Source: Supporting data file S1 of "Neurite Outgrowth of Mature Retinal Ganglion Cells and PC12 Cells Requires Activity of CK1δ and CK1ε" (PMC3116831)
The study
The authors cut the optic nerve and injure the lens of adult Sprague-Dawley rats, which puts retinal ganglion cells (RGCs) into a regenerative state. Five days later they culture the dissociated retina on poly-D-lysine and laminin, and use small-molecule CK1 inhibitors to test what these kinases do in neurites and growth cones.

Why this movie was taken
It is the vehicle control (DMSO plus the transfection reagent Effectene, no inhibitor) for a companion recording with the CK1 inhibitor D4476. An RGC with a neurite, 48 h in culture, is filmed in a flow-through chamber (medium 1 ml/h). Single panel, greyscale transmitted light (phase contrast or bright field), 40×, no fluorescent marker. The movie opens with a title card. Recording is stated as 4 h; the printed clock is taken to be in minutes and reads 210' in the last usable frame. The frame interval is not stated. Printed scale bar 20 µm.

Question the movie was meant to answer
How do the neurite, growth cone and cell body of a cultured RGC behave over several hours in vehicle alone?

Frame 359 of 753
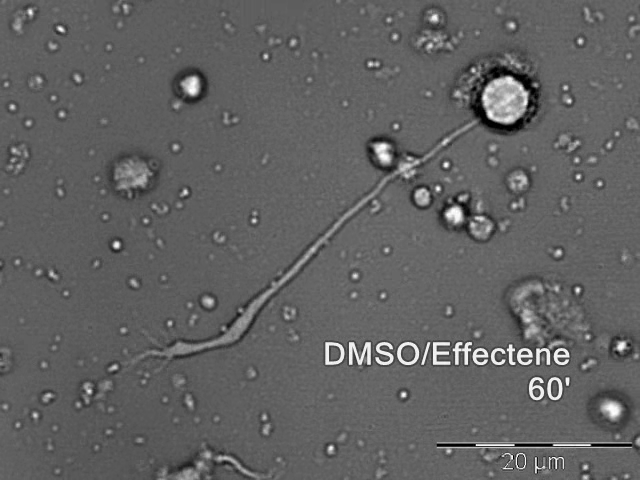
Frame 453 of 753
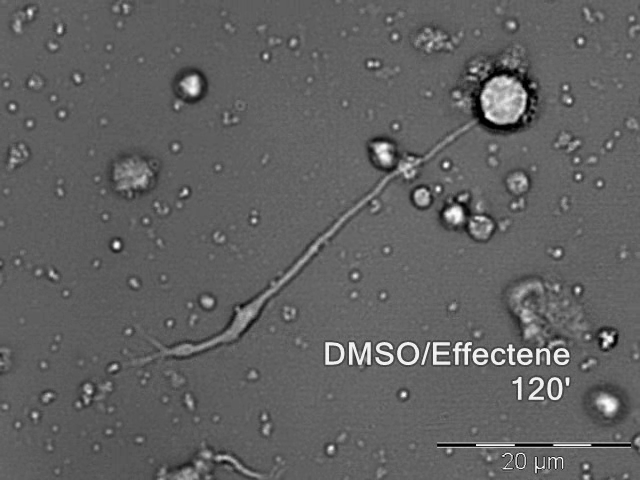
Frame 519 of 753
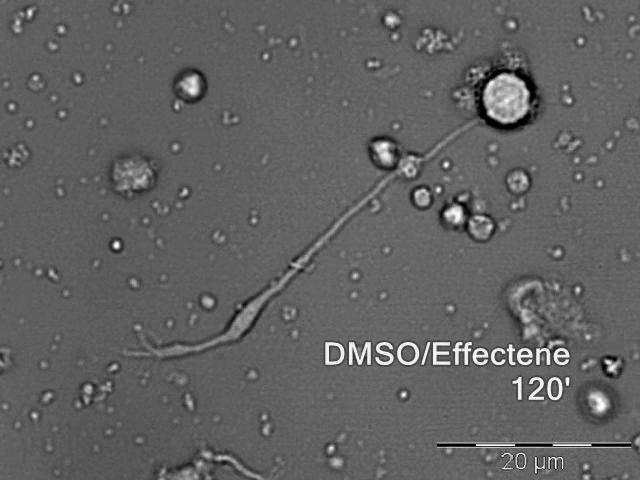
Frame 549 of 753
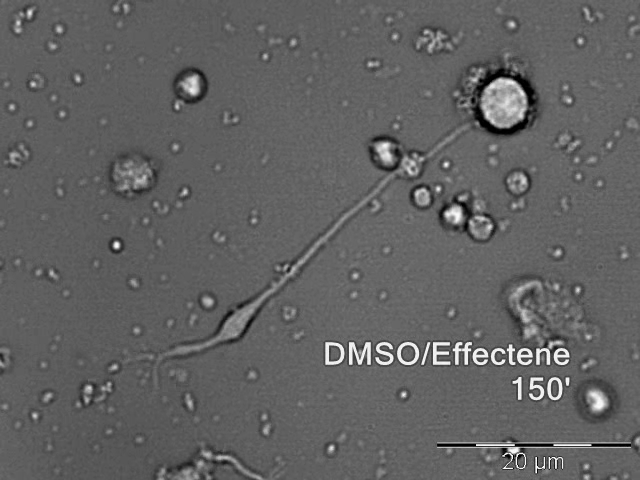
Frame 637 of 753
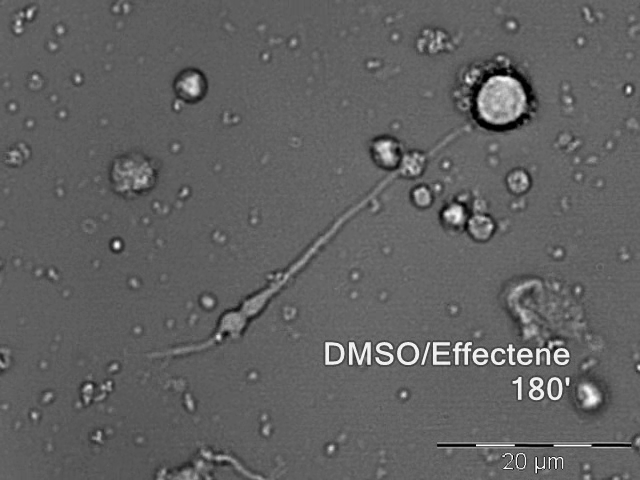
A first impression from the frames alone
A swelling builds behind the bend as the distal axon thins and the growth cone quietens. Seen: at the 0' label the bend is a nearly uniform shaft. It thickens around 60', is a compact swelling by 120' and the largest object on the axon from 150' on. Over the same period the segment ahead of it shrinks to a thin thread, and the broad forks and stars of filopodia (frames 258-409) give way to one or two faint processes. Inference: organelles, membrane or bundled microtubules that normally fill the growth cone's central domain may have settled at the anchored bend, leaving a starved but still motile tip. This would be a slow growth arrest without collapse, in a cell meant to be the healthy control. Early retraction or phototoxicity could look the same. The movie gives co-occurrence and order, not cause.

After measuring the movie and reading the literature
Control nerve fibre swells as its tip fades
In the one vehicle-treated control nerve cell filmed, a bulge slowly grew at a bend behind the fibre's tip, and over the same hours the part beyond it faded and the tip moved less; what caused this, and whether it is typical, was not tested.

This film is meant to show a control cell: one regenerating retinal ganglion cell in vehicle. Two limits come first. It is one axon, with no label for organelles, microtubules or volume and no second vehicle cell, so cause cannot be tested. And the order test I could run was inconclusive.

What is seen is solid. The axon's bend, already slightly wider than the shaft, swells from about 11 to 21 px in median width and its area rises by about half, while two other stretches of the same axon widen by 1-2 px. Focus does not explain it: at matched sharpness of unmoving debris the bend still gains 21-22%. The swelling stays put, becomes two-lobed and ends as one body. Beyond it, the axon loses phase contrast more than the shaft does, with a sharp step at frames 561-569 that a neighbouring bead does not share. True thinning is likely but falls below what the halo lets one measure. Filopodial movement falls by about half, or by a third to two fifths once early frames are blurred to match late ones.

The measurements that cut against the first reading concern timing and mass. Raw tip movement begins to fall near frame 381, after the first thickening, but normalised to debris its break lies anywhere from 261 to 696, and the bend's own break is as loose. Blur-matched activity already drifts down early. The second growth step of the swelling coincides with the tip's fall, and step-to-step changes are uncorrelated. The bend gains several times more area than the front measurably loses. Emptying of the growth cone into the bend is therefore unsupported, not refuted.

I favour a slow, incomplete pre-retraction change, perhaps provoked by flow, vehicle or light. Bulbs with attached remnants are known in NG108-15 cells, and fluid stress alone swells cultured axons, though in seconds. The inhibitor film shows abrupt beads and a bulb at retraction instead.

The authors printed the swelling without remark: Figure 7C shows this cell with it at 120 and 240 min, and Figure 7D has control length easing to about 93%. The passages read do not discuss it. The paper's contrast stands, as inhibited neurites lose about 90% or more; this control is simply less steady than its length trace suggests. Repeat vehicle cells with and without flow and light, plus volume and mitochondrial markers, would decide it.

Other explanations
1) First reader's mechanism, growth-cone contents settling at the bend and starving the tip: about 20%. For: fixed site; raw tip fall follows early thickening. Against: order inconclusive after focus normalisation, increments uncorrelated, and area gain at the bend (about 450 px2) far exceeds the loss in front (about 40-80 px2, halo-limited).
2) Varicosity and decline from flow, vehicle, heat or light: about 25%, and a possible trigger of the best guess. For: fluid pressure alone induces varicosities in cultured axons; flow chamber used. Against: those arise within seconds and as many beads; here one over hours. No unexposed cell to compare.
3) Focus or tilt explains the whole: about 5%. For: debris and proximal axon fade. Against: focus-matched swelling, front/shaft ratio. It does explain part of the late tip decline.
4) Travelling actin wave: about 5%. Against: swelling stays at the bend for over 2 h.

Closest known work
Nearest opened: PMC3705140 (passages): in NG108-15 cells a retraction bulb forms before retraction, with attached fibres, and 'fold collapse' halts growth without retraction. Same: bulb, attached remnants, halt. Differs: bulb is the condensed cone, in minutes, in a cell line. What is left as new: one example, in an adult RGC control axon, of a swelling behind a still-motile tip over hours.
PMC7886671 (passages): fluid stress rapidly and reversibly induces varicosities in hippocampal axons; differs in speed and number.
PMC6546251 (passages): transport/microtubule imbalance stalls neurites with dystrophic bulbs; models and siRNA in cortical neurons.
PMC13131547 (preprint, passages): modelled mitochondrial jams swell axons; simulation.
PMC7347967 (passages): dystrophic growth cones lose filopodia and lamellipodia; no swelling behind the cone in the passages read.
PMC9406316 (one passage): on branch points, not informative here.
PMC4805541, PMC5741660 (not opened, abstracts): travelling actin waves; the swelling here does not travel.

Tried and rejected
My earlier statement that the swelling leads the tip decline by about 1.5 h: withdrawn, because focus-normalised and blur-matched activity do not give a clear late onset. Edge-to-edge width as proof of thinning: halo floor. Dip in median bend width at 661-721: two-lobed shape, not shrinkage. Tip activity before frame 201: floating debris and focus change. Frames 91-157: defocused, no baseline. Cross-correlation of increments: uninformative. Leftmost swept column: saturated by debris.

